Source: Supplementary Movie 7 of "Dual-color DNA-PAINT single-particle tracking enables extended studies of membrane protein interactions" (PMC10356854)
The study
The authors adapt DNA-PAINT single-particle tracking to two colours and to living cells. A protein carries a DNA docking strand, and short dye-labelled imager strands from solution bind it transiently and exchange.

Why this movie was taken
It belongs to the live-cell part, where two labelling routes are used with two docking-imager sequence pairs: benzylguanine-DNA on an extracellular SNAPtag, and anti-GFP nanobody-DNA on an extracellular GFP. Jurkat T cells express model membrane proteins (CD86 transmembrane fusions); the exact constructs in this movie are not stated. Green and magenta are the two imager channels (dyes Cy3B and ATTO643); elsewhere in the paper magenta is Cy3B and green ATTO643, but this is not confirmed here. It is a single-panel TIRF overlay, taken at room temperature. The paper says cells in its TIRF videos appear as dark shadows against background from free imager strands. 80 ms per frame; printed clock 0.00 to 39.92 s; the file has about two copies of each frame. Scale bar 10 µm.

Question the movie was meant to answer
Where do spots of each colour appear relative to the cells, how do they move, and how do the two colours compare over time?

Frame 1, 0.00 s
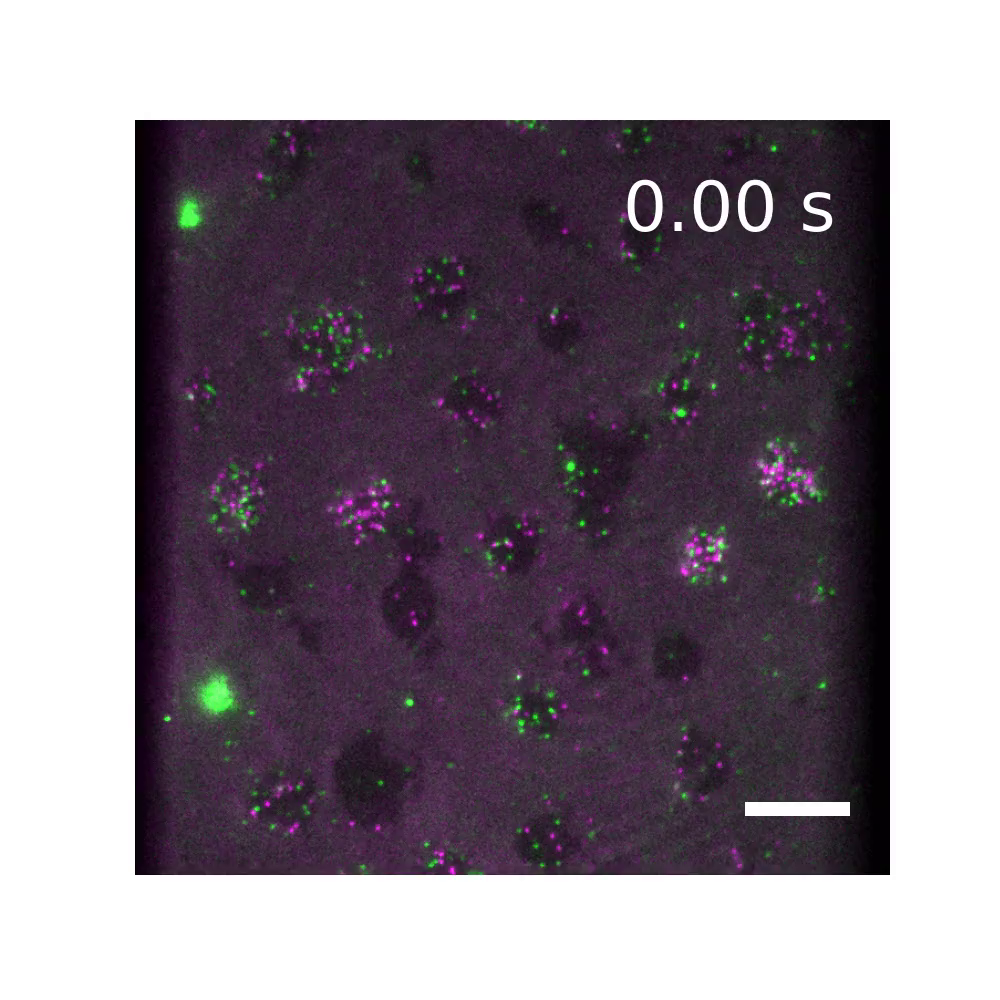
Jurkat T cells rest on glass, displaying CD86-based model proteins whose extracellular SNAPtag or GFP carries a DNA docking strand. An imager strand from the medium pairs with its docking strand, rides with the protein through the membrane, then leaves and can be replaced, so bleaching of one dye need not end observation of that protein. Free imagers diffuse too fast to resolve in 80 ms and form a haze; cells exclude this solution from the thin TIRF layer and so appear as shadows, roughly 5–10 µm wide. The experiment asks how the two labelled populations move in living membranes, and whether they move together.

At the start, both imagers are already bound: most spots lie within or along the cell footprints, with few on bare glass, as expected for docking on cell-surface tags. Binding differs greatly between cells. Some footprints hold dozens of spots in both channels, while neighbouring shadows are almost empty, probably reflecting unequal expression, labelling or membrane contact. Several cells carry spots mainly near their margins, perhaps because imagers reach the tight contact poorly. Most spots show one channel only; the overlaps in crowded cells could be chance proximity, so pairing, like mobility, cannot be judged from one frame.

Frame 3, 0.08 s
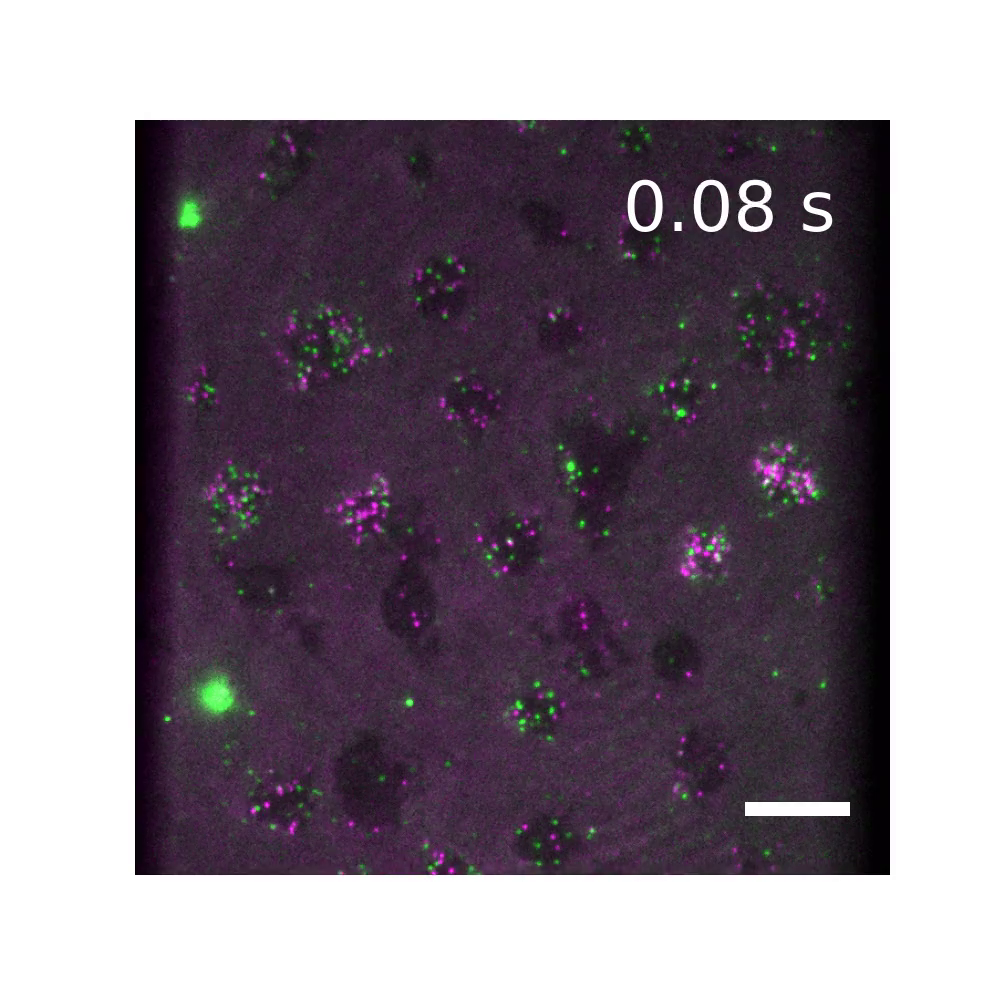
The tagged proteins are already shifting within the membrane while the cells stay still. Over one 80 ms step every shadow keeps its outline, but many spots inside the footprints are displaced by a few tenths of a micrometre or cannot be matched with confidence. Lateral diffusion would do this: at roughly 0.1–0.5 µm²/s, typical of single-pass membrane proteins, a molecule would move about 0.2–0.4 µm. Imager binding or release could explain some appearances and losses, and in the crowded cells neighbours are too close to tell these apart.

Not everything moves. Several isolated spots on bare glass and the two brightest compact spots at cell margins hold position, so they are probably stuck imager or aggregates. A close pair in one sparse cell also barely shifts, perhaps slow or confined protein. Both channels include shifting spots. One sparse cell now has a bright two-channel overlap, but a single frame cannot separate co-motion from chance.

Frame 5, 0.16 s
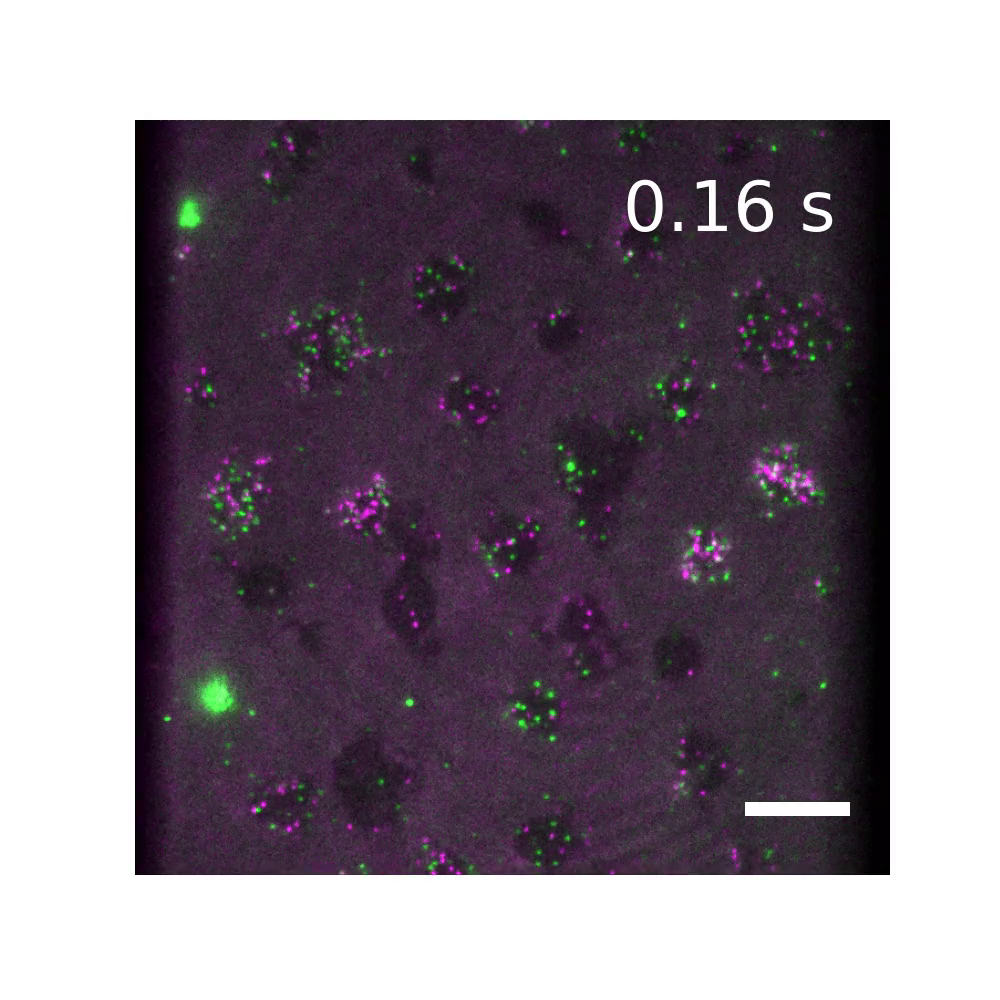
The tagged proteins keep diffusing within stationary cells, and a second step makes the mobility contrast firmer. Cell outlines hold, yet in the crowded footprints both channels have rearranged so much that few spots can be matched by eye, through movement, imager exchange or both. By contrast, the compact bright spots at cell margins and several spots on bare glass have now held position across three frames, supporting stuck imager or aggregates. The close pair in one sparse cell still barely moves, consistent with slow or confined protein.

Most two-channel overlaps look brief or ambiguous. At the margin of one small, sparse cell, a blended signal is now resolved into neighbouring single-channel spots a few tenths of a micrometre apart, favouring chance proximity there. The bright overlap noted in another sparse cell stays in place but looks partly offset; two frames of co-position without clear travel do not establish that two proteins move as a pair.

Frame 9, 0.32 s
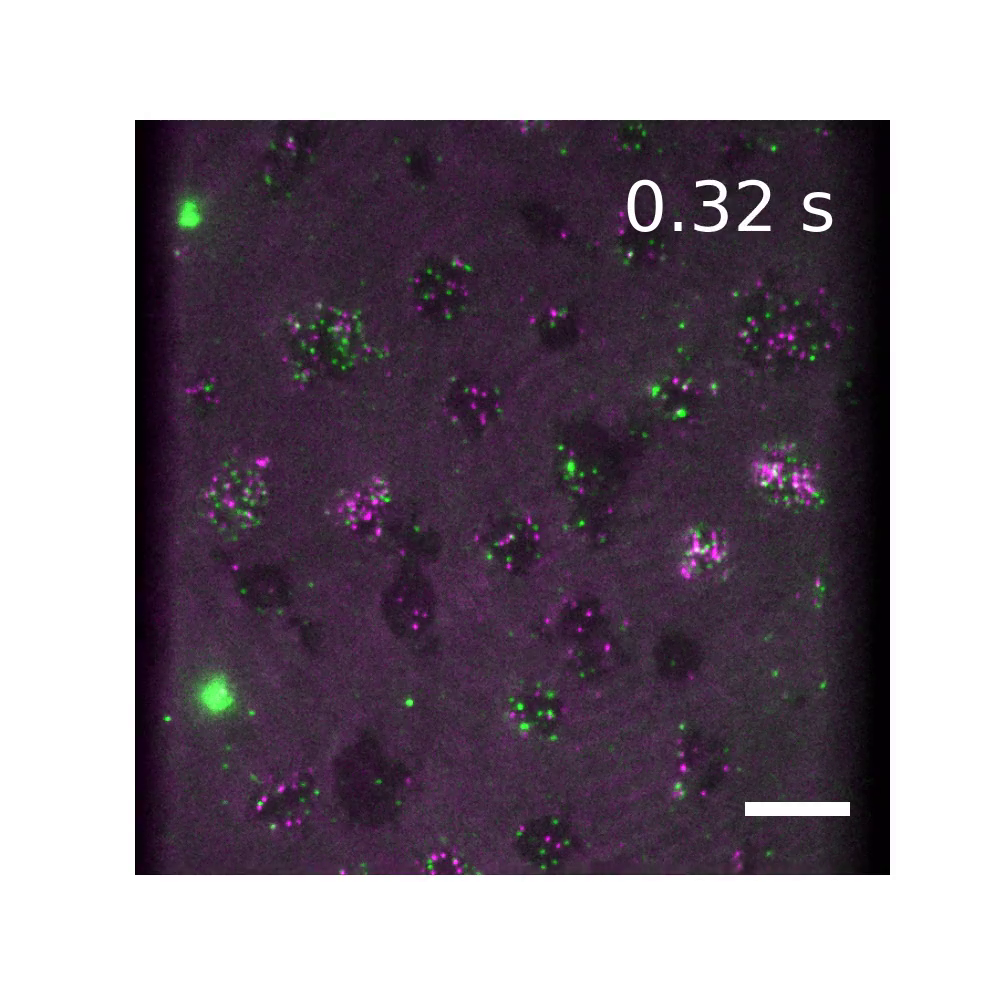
The tagged proteins keep exploring the membrane of cells that have not moved, and imager exchange now has a plausible visible example. A single-channel spot appears in a nearly empty shadow and stays close to that position into the current frame. The nearest crowded cell is several micrometres away, far beyond a diffusive step of 80 ms, so an imager probably bound a docking strand there, although non-specific sticking is possible.

In moderately filled footprints, both channels have rearranged again, with no obvious difference in mobility between them. The close pair in one sparse cell and the bright marginal spots still hold position, strengthening the case for slow or immobile material.

Co-motion remains unproven. In the sparse cell carrying a bright stationary marginal spot, a two-channel overlap persists over consecutive frames but barely travels. Linked proteins, confinement of separate molecules or a shared sticky site would all fit; joint displacement along a path would be needed to favour pairing.

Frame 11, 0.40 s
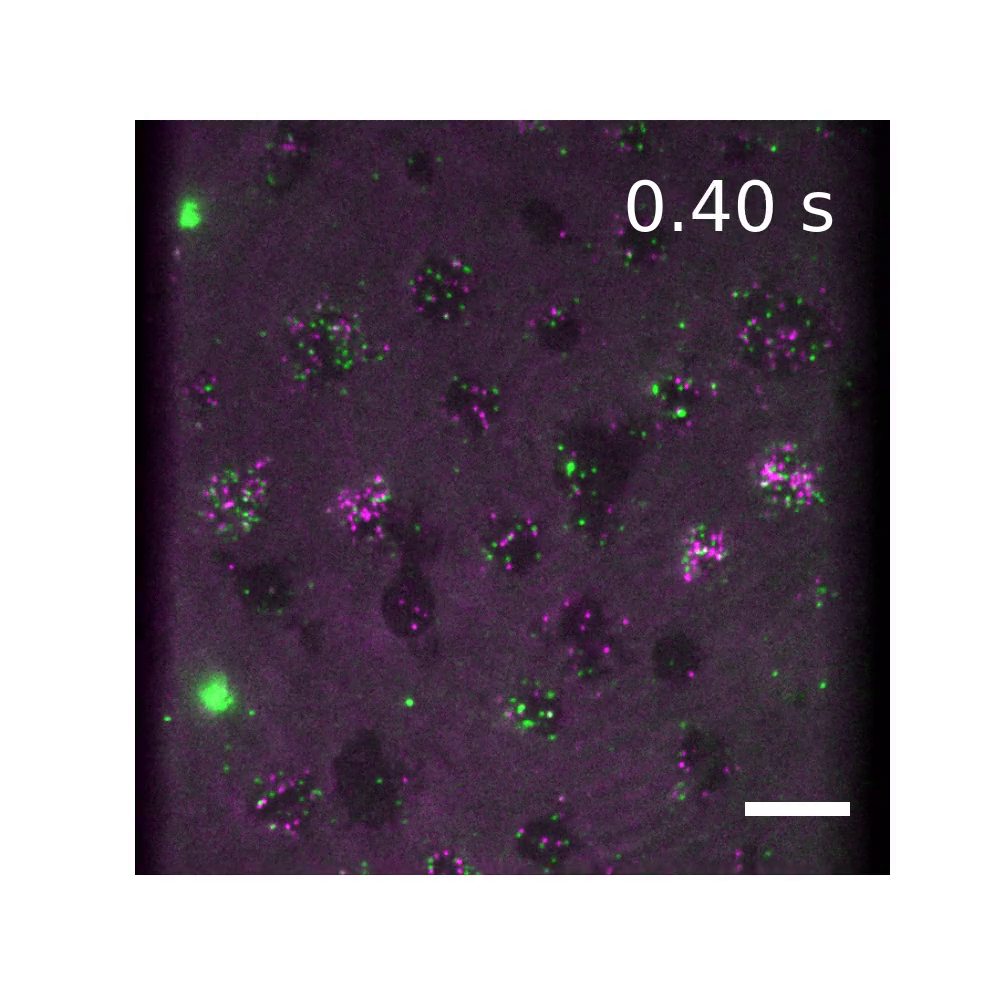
The tagged proteins take another diffusive step in membranes of cells that stay put, and some signals are better explained by gain or loss of imager. Beyond the cell carrying bright marginal spots, one of two isolated signals disappears after only a few frames while the other holds still. No nearby spot matches a displaced copy, so imager probably detached or bleached. The brief signal need not have been on bare glass: spots recur in this strip just outside the shadow far more often than on open glass, so a thin protrusion bearing docking strands is as likely as non-specific sticking. The steady one behaves like stuck imager.

At the margin of one well-filled cell, a bright, compact single-channel signal becomes more drawn out. Several molecules moving apart would explain this better than a stable aggregate, though imager exchange could contribute.

Both channels still rearrange in crowded footprints, while the bright marginal spots remain fixed. New overlaps appear in two cells, and the persistent marginal overlap still does not travel, so neither case shows co-motion.

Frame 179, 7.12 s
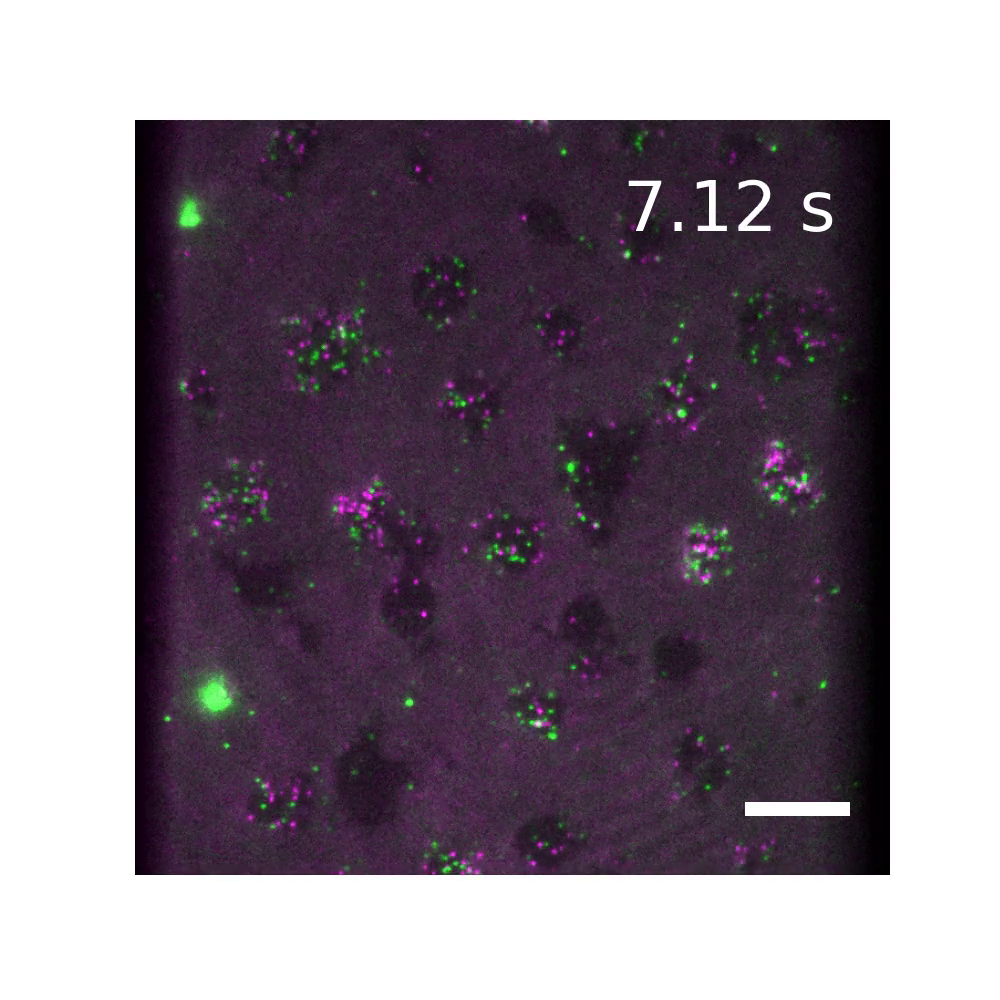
Imager exchange appears to be keeping both populations of tagged proteins visible: nearly seven seconds on, the same cells are still well labelled in both channels, with no general loss of spots. Bound dyes that were never replaced would be expected to thin out through bleaching or release, although 7 s alone does not prove exchange. Labelling still differs between cells, which favours lasting differences in accessible docking strands.

Within cells the balance can shift. The compact crowded cell, at first dominated by the magenta-channel imager, now carries many spots of the other imager too, and does so across consecutive frames. Access beneath the cell or the set of molecules in contact may have changed.

The cells stay put, and the triangular cell keeps the same outline and contact area, about 70 µm², so this contact is neither spreading nor retracting. Its bright marginal spot and several spots on bare glass persist, supporting long-lived attached material. Bright overlaps occur in crowded cells, but co-motion remains undemonstrated.

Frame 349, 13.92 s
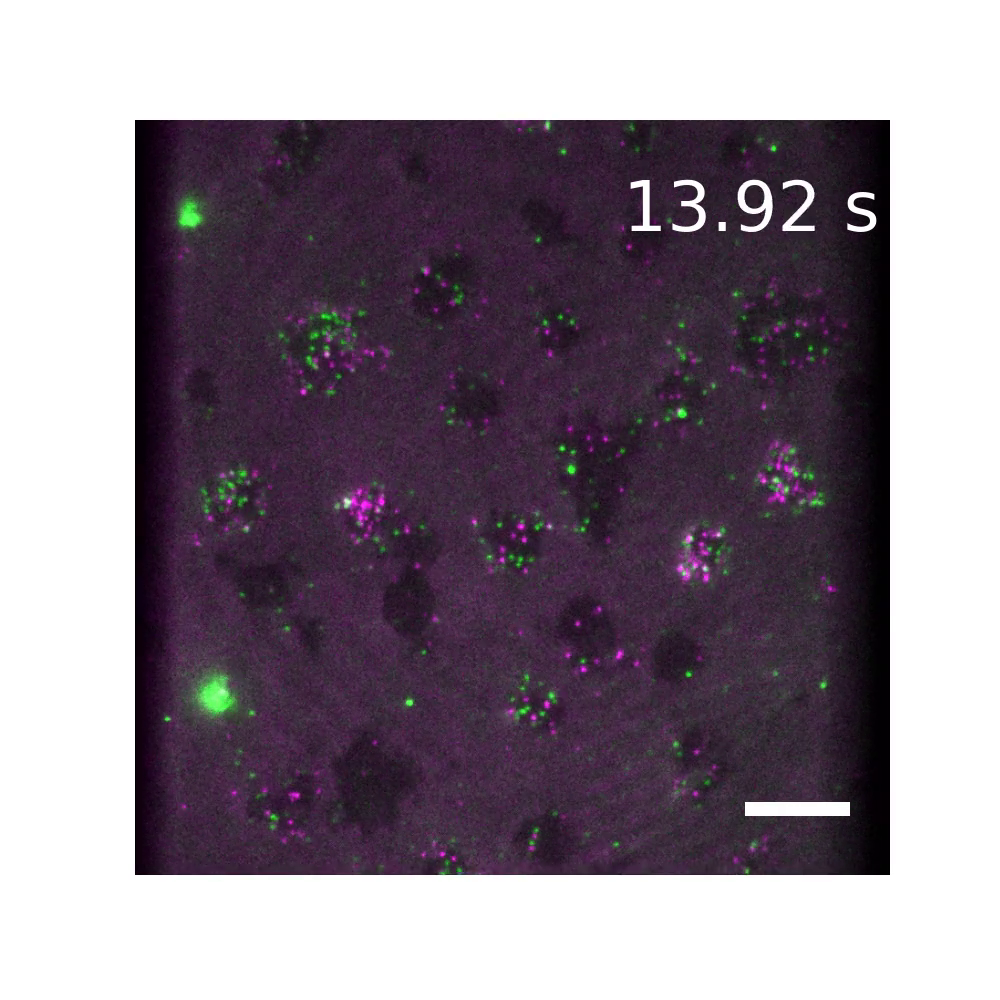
Imager exchange probably still sustains both labelled populations, because nearly seven seconds later the well-filled cells remain crowded in both channels with no general thinning. Labelling of individual cells does drift. Some sparser cells hold about half, or fewer, of the spots they had at 7 s, and the compact crowded cell again carries many magenta-channel spots, concentrated on one side. That reversal weakens my earlier suggestion of changed access beneath this cell; fluctuating binding and diffusion through the contact may suffice.

Some contacts are changing slowly. One nearly empty shadow has broadened by roughly a tenth since the start, and the large upper-right cell's shadow has also extended, both consistent with spreading. The triangular cell's shadow is almost unchanged, yet the bright spot on its margin has crept about 0.3 µm toward the cell's tip while spots on glass hold still. It is therefore probably attached to the cell or its edge rather than to the glass.

Spots of both channels recur just beyond some footprints, including the gap between the triangular cell and its well-filled neighbour. Tagged proteins may occupy thin membrane protrusions there, although stuck imager is possible. No two-channel pair clearly travels together.

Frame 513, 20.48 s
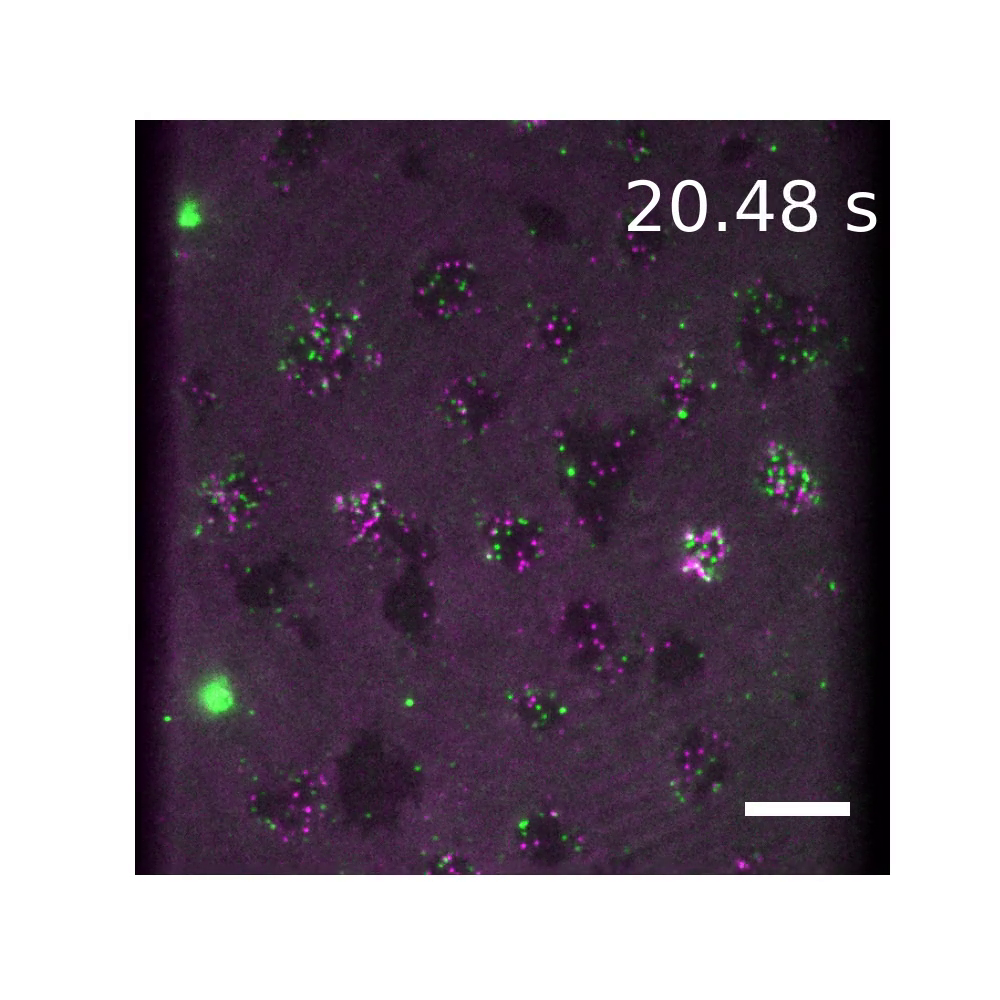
Imager exchange probably still sustains labelling, because both populations remain well represented at 20 s and some sparsely labelled cells have regained spots. The compact crowded cell now carries many strong signals in both channels, and this lasts across several frames. Since both imagers increase there, more membrane or tagged protein may have come within TIRF range, although chance clustering of binding could contribute. Its two-channel overlaps are about twice as common as chance alignment predicts, so molecules may share small regions or sometimes pair, but overlap without shared travel cannot tell these apart.

The triangular cell's contact stays nearly constant, but about four magenta-channel spots at a time now move well inside it, where almost none lay in the first seconds. Proteins probably diffuse inward with imager already bound, or imager reaches beneath the cell; either way, the contact is not closed to labelled protein. The bright spot on its margin has now crept about 0.5 µm toward the cell's tip, while glass spots stay put, so it seems to move with the cell edge.

The spots bridging to its well-filled neighbour are gone, fitting transient protrusions or short-lived sticking. Elsewhere, the forked arm of a nearly empty round cell has thinned, as in a slow retraction.

